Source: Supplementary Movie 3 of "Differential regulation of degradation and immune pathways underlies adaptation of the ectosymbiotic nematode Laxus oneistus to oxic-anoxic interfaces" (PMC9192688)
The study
The authors collect L. oneistus, a free-living marine nematode coated by a sulfur-oxidizing bacterial symbiont, from sand bars off Carrie Bow Cay, Belize. They incubate batches of worms in seawater with different oxygen levels, with or without sulfide, and compare their behaviour, transcripts, proteins and lipids.

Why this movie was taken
It is one of four films of batches of 50 worms. The supplement describes this one as a batch after 1 day (24 h) in anoxic sulfidic seawater (0% air saturation, 25 µM H2S); the others show the start of incubation, 24 h in oxic seawater and 6 days in anoxic seawater. Single panel, pale worms on a dark background, no fluorescent marker. No clock or scale bar is visible in the two frames seen, and the frame interval is not given. The match rests on caption number and file order, as no label in those frames confirms the condition.

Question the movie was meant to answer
What are the worms' posture, movement and arrangement relative to one another after a day in this water?

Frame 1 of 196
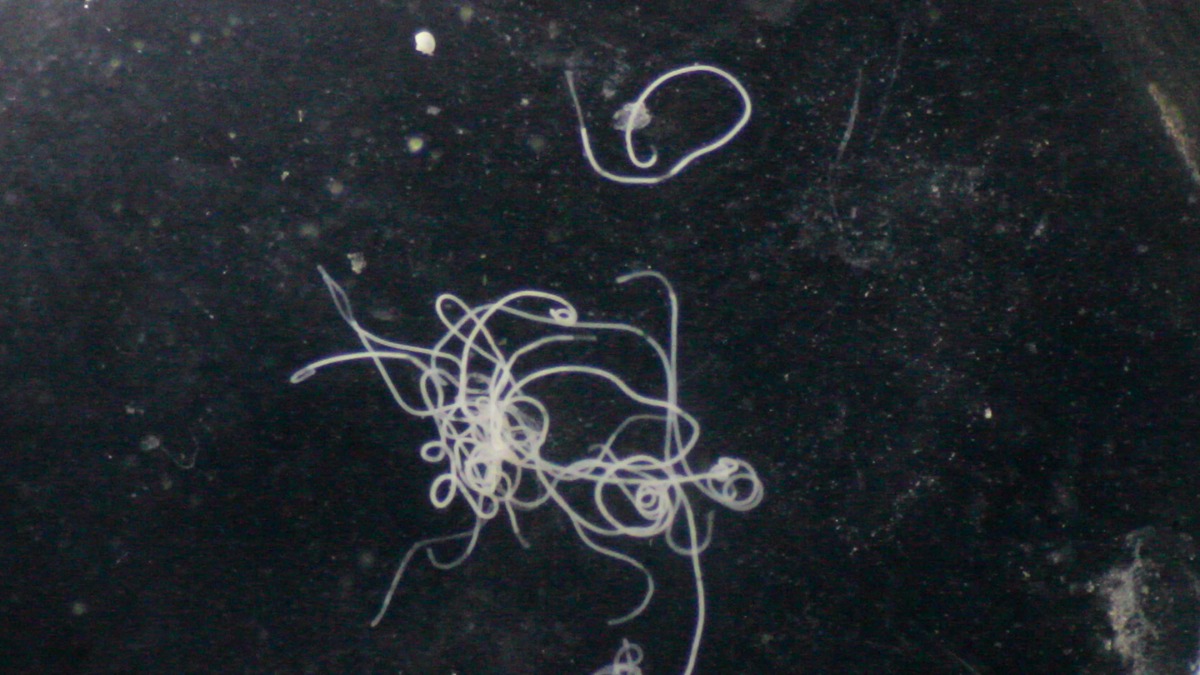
Laxus oneistus is a partnership: a thread-like nematode whose cuticle carries a single layer of sulfur-oxidizing bacteria, except over a bare front region that in males can reach a tenth of body length. Skin glands secrete the lectin Mermaid, which helps bind the coat, and the coated worms contain elemental sulfur (PMC3294214). The pale, opaque bodies fit that light-scattering layer. Several worms end in a thinner-looking, translucent tip that turns abruptly opaque, most clearly the solitary worm and one at the upper edge of the cluster, as expected where the bare anterior meets the coat.

The conflict being probed is that sulfide can feed the bacteria but poison animal respiration, while anoxia forces the host toward anaerobic ATP production. Posture and movement report whether its nerves and muscles still work after a day, assuming this is the 24 h anoxic sulfidic batch.

Most visible worms are knotted together, with free ends extending outward and several bodies wound into tight coils; one lies apart in an open loop. Bends this varied argue against a uniformly straight, limp batch. Out of sand, this species is known to curl around itself and its neighbours by touch-seeking (thigmotaxis), leaving the front end protruding (PMC3294214), so knotting is not in itself a sign of stress. A still cannot show whether mucus or handling adds to it, or that the worms are moving.

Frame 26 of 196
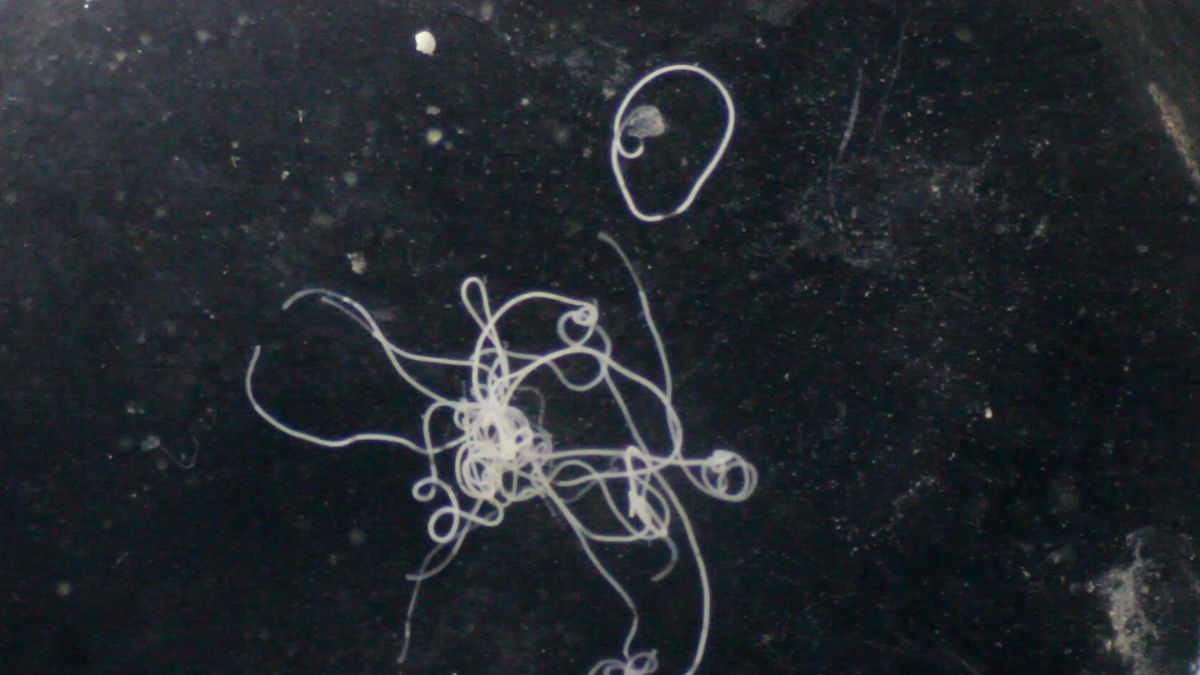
The worms are alive and their neuromuscular system works: free ends bend and sweep in different directions while debris around them stays put, which rules out simple drift. One end extending from the cluster opens from a hairpin into a wide arc, another lifts and straightens before curving again, and the solitary worm brings its translucent, probably anterior, end inward until its loop closes. Nematodes bend by shortening longitudinal muscle on one side against a pressurised body, so these changes need continuing ATP. If the water is truly anoxic, that ATP probably comes from fermentation or from rhodoquinone-based fumarate respiration, which lets C. elegans survive high sulfide (PMC11422605), though movement cannot identify the pathway.

Two translucent tips that start looped across each other slide along one another until one reaches well ahead, so head-to-head contact does not bind them. The cluster holds together, and the coil farthest out barely shifts, while another near it turns from a flat spiral to edge-on. This weakens the idea of an inert tangle, and suggests some worms anchor with coiled regions, possibly tails, while free ends probe. Mucus or mechanical tangling could still help hold them, and without a time scale vigour cannot be judged.

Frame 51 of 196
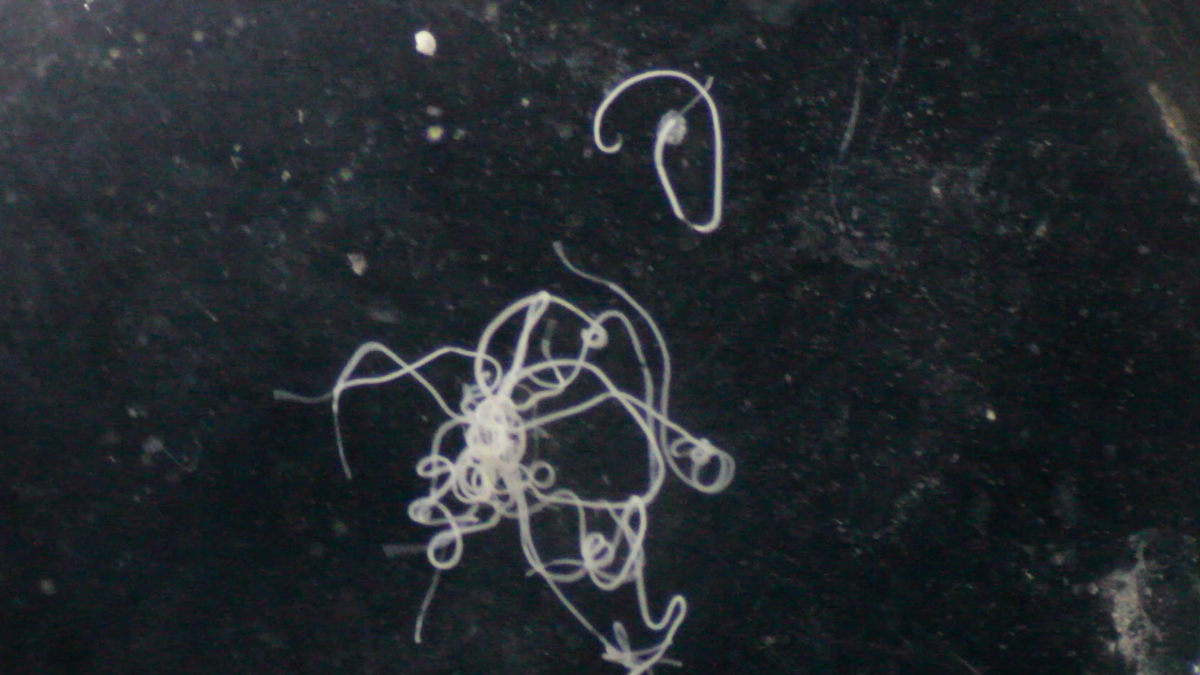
The worms can shorten their reach by folding actively, and the cluster is partly built that way. One worm that stretched away from the knot in a wide arc throws itself into a series of tight bends, draws back and ends as stacked loops against the cluster edge. Its tip blurs midway, so this stroke is faster than most neighbouring movements. Serial bends of alternating direction imply that dorsal and ventral muscles are still being coordinated along the body. This qualifies my earlier anchor idea: coils also form in freely moving regions, so they need not be tails or fixed holdfasts.

The solitary worm opens its loop and pushes its translucent, probably anterior, end past a debris clump and across its own body, while its opaque end stays hooked. It coils and bends without neighbours. The knot's core persists, and the coiled worm at its far side shifts slightly inward, perhaps pulled by entangled neighbours. Whether attraction or mucus maintains contact remains unresolved.

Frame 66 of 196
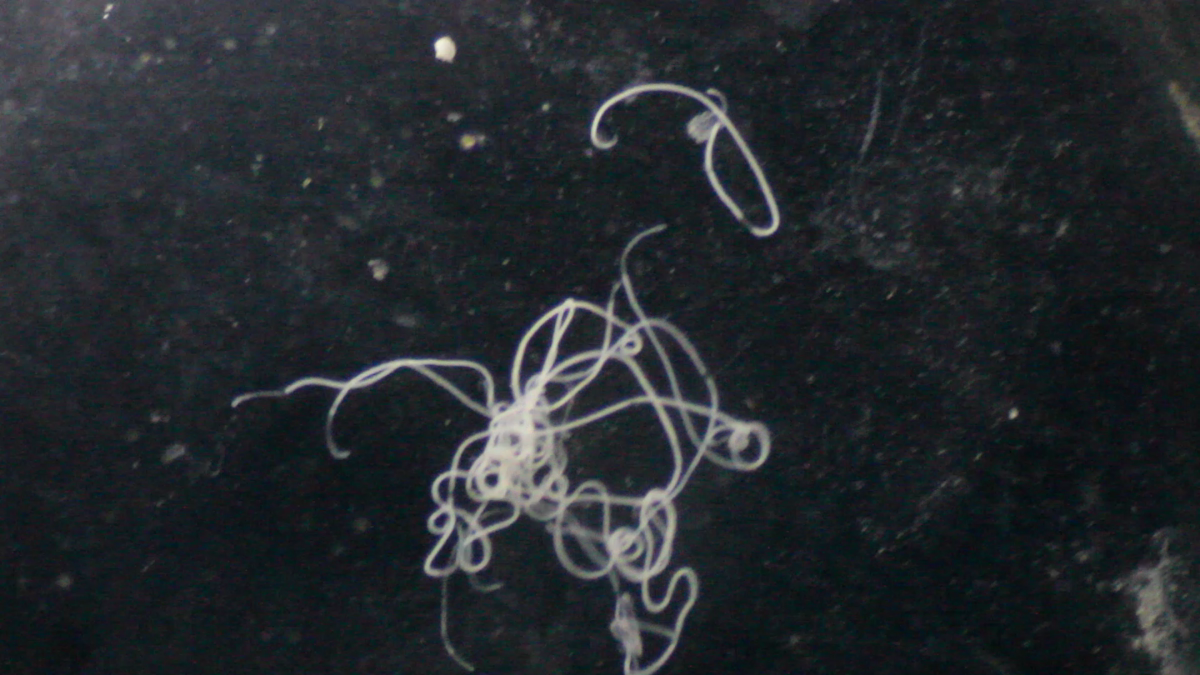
Many of the worms keep exploring with their front ends while the knot stays in place. After allowing for a shift shared with the surrounding debris, the core has hardly moved. The worm above it swings its translucent, probably anterior, tip across and turns it over to the opposite side, gradually at first, which probably reflects alternating activation of opposing body-wall muscles. A second translucent tip rises out of the cluster until it overlaps the first, so heads can meet without obvious recoil, though contact at the same depth is unproven. On the opposite flank a kinked worm straightens and reaches outward, while its neighbour hooks its tip.

Below the core, a worm that had reached obliquely across to a neighbour's coil turns its translucent end down until it hangs beside that coil, whose stacked turns swing upright with it. The two may be pushing on one another. The late smear of the loops there is at least partly shared motion, so it does not show a fast stroke. The solitary worm tilts its long loop away from its hooked opaque end and curls its tip beside the debris clump, which shifts slightly with it, perhaps stuck by mucus. Overall, activity is strongly local: moving bodies rearrange without dispersing.

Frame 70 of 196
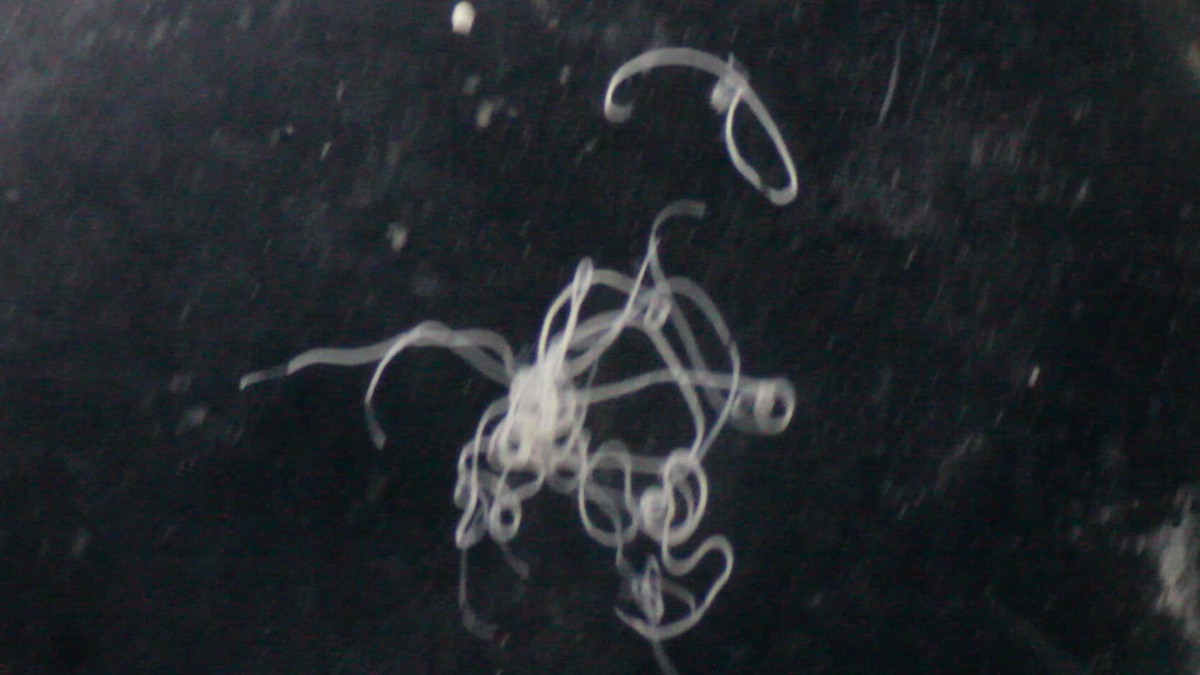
The worms keep rearranging locally while the knot holds. The apparent lurch of the whole batch at the end is shared with the debris, as is most of the final blur, so it reflects camera or dish motion, not a synchronized contraction.

Against that shared shift, the second worm rising from the cluster toward the upper pair of tips loses its curve and stretches almost straight, while the overlapping translucent tip reaches a little farther out. On the opposite flank, the hooked worm swings its free end toward the cluster while its neighbour slides about as far the other way, outward, and a short tip below the core uncurls. Individually timed, even opposite, bends like these suggest each worm is driving its own body-wall muscles.

Beneath the cluster, the stacked turns of a coiled worm sharpen into a narrow loop crossed by further strands, with a neighbour's translucent end alongside; the coil was already there, so this is a change of posture or clarity, not a new one. The solitary worm essentially holds its posture, showing that pauses occur outside the knot too.

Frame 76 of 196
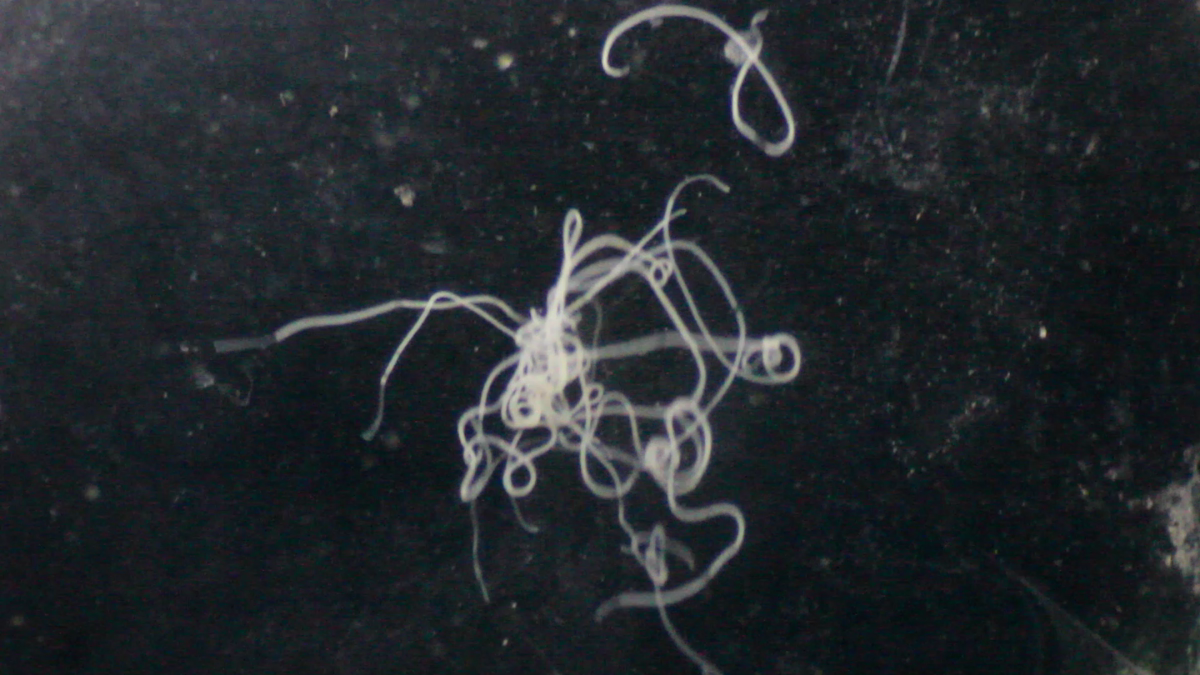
Several worms extend their free ends from the knot, with no sign of the group dispersing. Measured against the drift shared with the debris, the pair on one flank both reach farther out: the hooked worm opens its bend and straightens, and its neighbour slides its translucent, probably anterior, tip outward. Below the core, a thin end loses its hook, while the lowest looping body opens its curve and pushes its end away. Relaxing a bend probably means easing contraction on the inner side while cuticle stiffness, internal pressure and the opposing muscle restore length.

The straightened worm above the knot now slides its tip past its neighbour's body. The two cross without obvious recoil or entwining, again with depth uncertain. The solitary worm pokes its tip a little beyond the debris clump.

The coils and core keep their arrangement, so probing and holding continue together. The worms' progress is gradual, and the late blur, strongest across horizontal bodies, is mostly shared motion rather than a fast stroke.

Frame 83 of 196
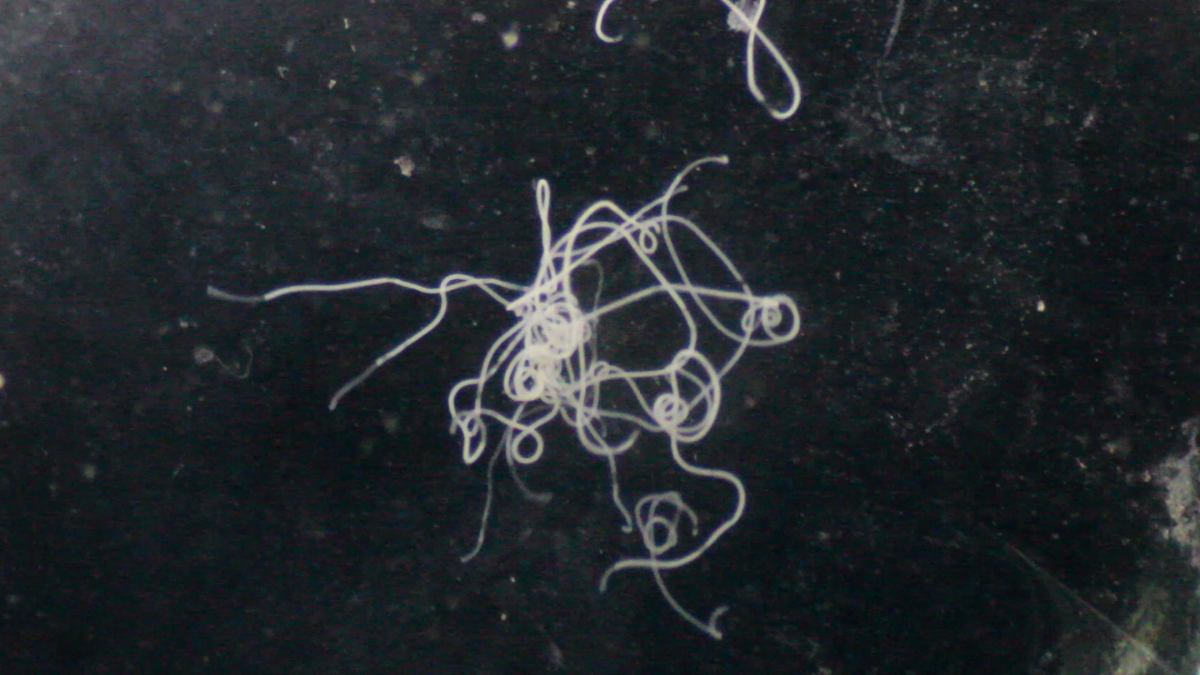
The knot's outward-reaching worms keep steering their front ends while their bodies stay held in the core. Measured against the debris, the formerly hooked flank worm continues to straighten, steadily carrying its translucent, probably anterior, end farther out from the cluster. Its neighbour tilts its own tip from sagging to lifted. The two turn the same way and cross near their bases, so one may partly lever the other, though each bends differently along its free length, which suggests its own muscle activity.

A tall loop above the core narrows and tips toward these two, showing that looped mid-body regions move as well as heads. Below the core, one thin end swings sideways. Of the crossed tips above, one loses its droop and flattens while the other barely changes.

The worm coiled beneath the cluster opens its narrow stack into several rounded turns. The solitary worm roughly keeps its posture; it leaves view through the shared shift, not by swimming.

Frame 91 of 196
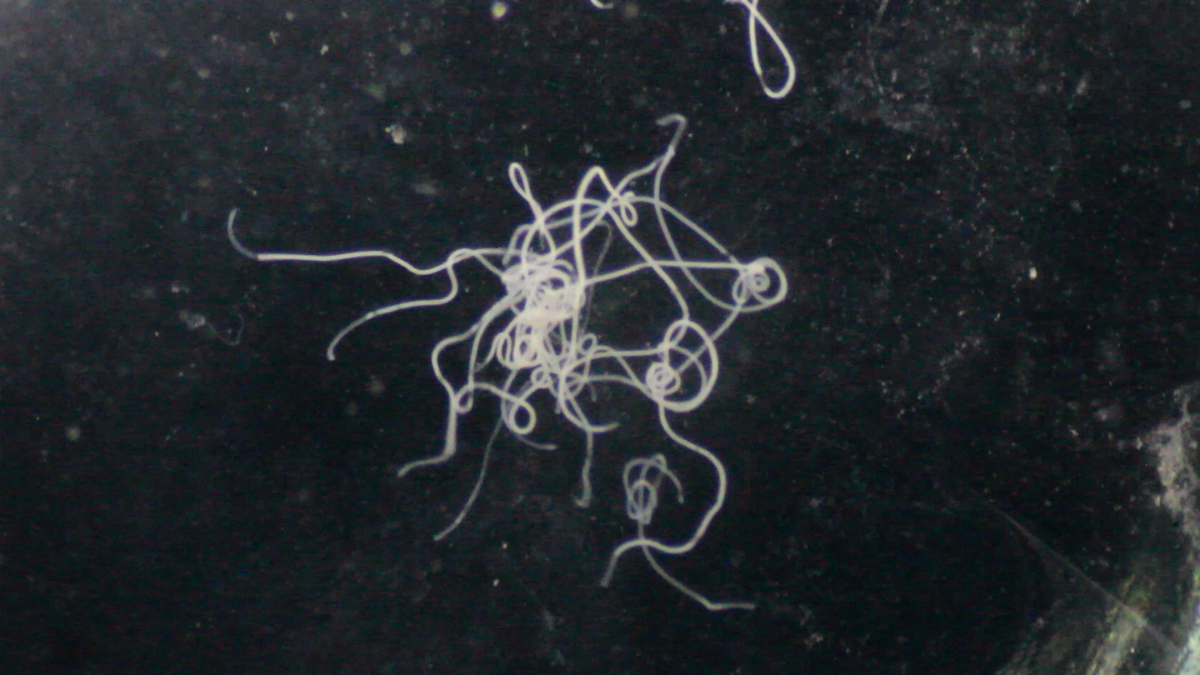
The knot is not a passive anchor: its core is now rearranging as the free ends probe. Against the drift shared with the debris, fresh loops push out of the top of the core late in the interval, and the tall loop beside them opens and tips toward the flank pair. My earlier picture of a fixed core therefore needs softening, although the two tight coils on the far side barely change.

The quickest action comes from a worm at the lower flank, which unfolds a hairpin and swings its end outward early on, then holds it extended. Elsewhere, the longest-reaching worm curls its translucent, probably anterior, tip while the opaque body behind stays nearly straight, suggesting that front-end muscles can be driven separately from the rest. An upper tip hooks back, while the lowest tip uncurls.

Such varied timing and direction fit individual muscle activity, though entangled neighbours probably tug on one another. Whether the worms actively seek this contact remains open.

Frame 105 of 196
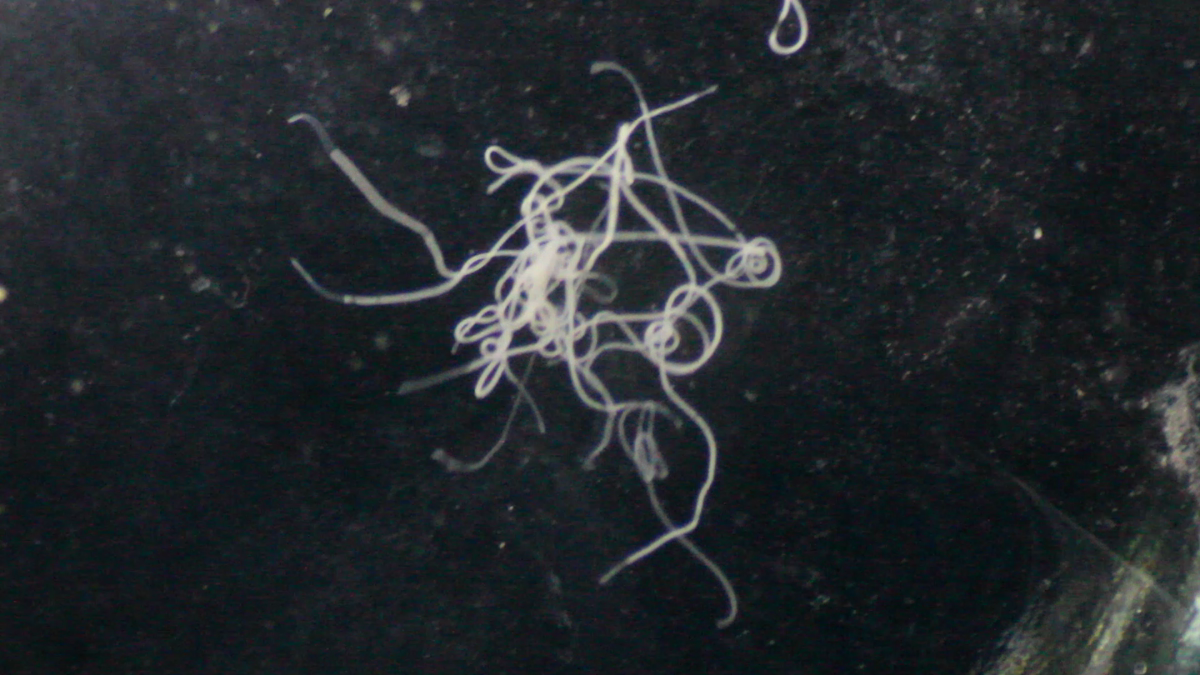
The worms are now tightening part of the knot as well as probing from it. At the lower flank, a wavy body gradually gathers into narrow folds against the core while its free end straightens and lifts. Just above the core, bodies stack into a compact series of turns that look wound around neighbours. Such folding probably draws worms together by local muscle shortening, though mucus or friction could help hold it, and overlap can mimic winding.

Relative to the debris, the longest-reaching worm swings upward with its opaque body joining in, and its translucent tip reverses its curl, as expected if muscle activity switches sides. Its neighbour extends and lifts its own tip. The crossed upper worms point their ends in opposite directions, so contact has not locked them together there.

One far coil shifts toward the other without unwinding, perhaps tugged by entangled bodies. The solitary worm's visible loop holds its shape.

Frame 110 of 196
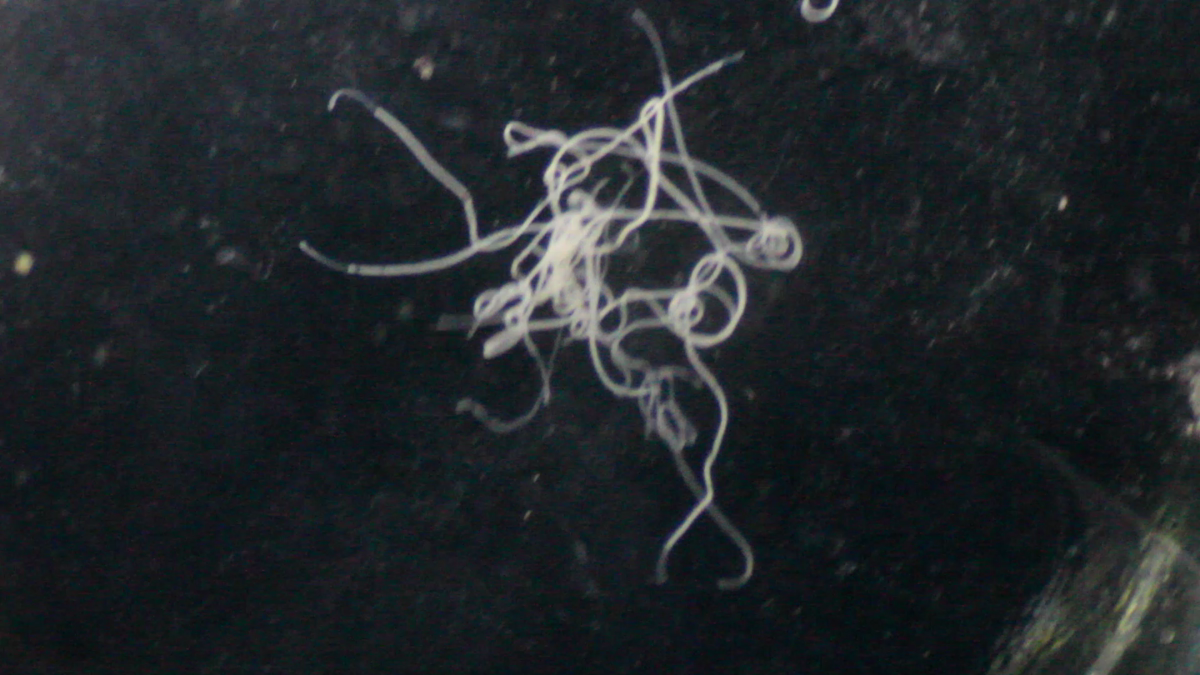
The worms partly undo the winding just above the core, so contact there is reversible. The compact stack of turns separates over a few frames, leaving the upper loops apart from a fresh curl at the core's top, while a thin end rises beside it. This weakens the idea of bodies glued or locked there; overlap may also have exaggerated the winding. Active bending probably loosens the turns, though pulling neighbours could help.

Relative to debris, the longest-reaching worm steepens its opaque body and hooks its translucent tip downward, so front and body still bend separately. Its neighbour slides farther out. Above, one crossed worm unhooks and extends its tip while the other stays put.

Below, a worm progressively swings its end inward toward a curling neighbour; whether it is attracted cannot be told. The lower-flank free end keeps lifting. The far coils hold, so loosening is local and the group does not disperse.

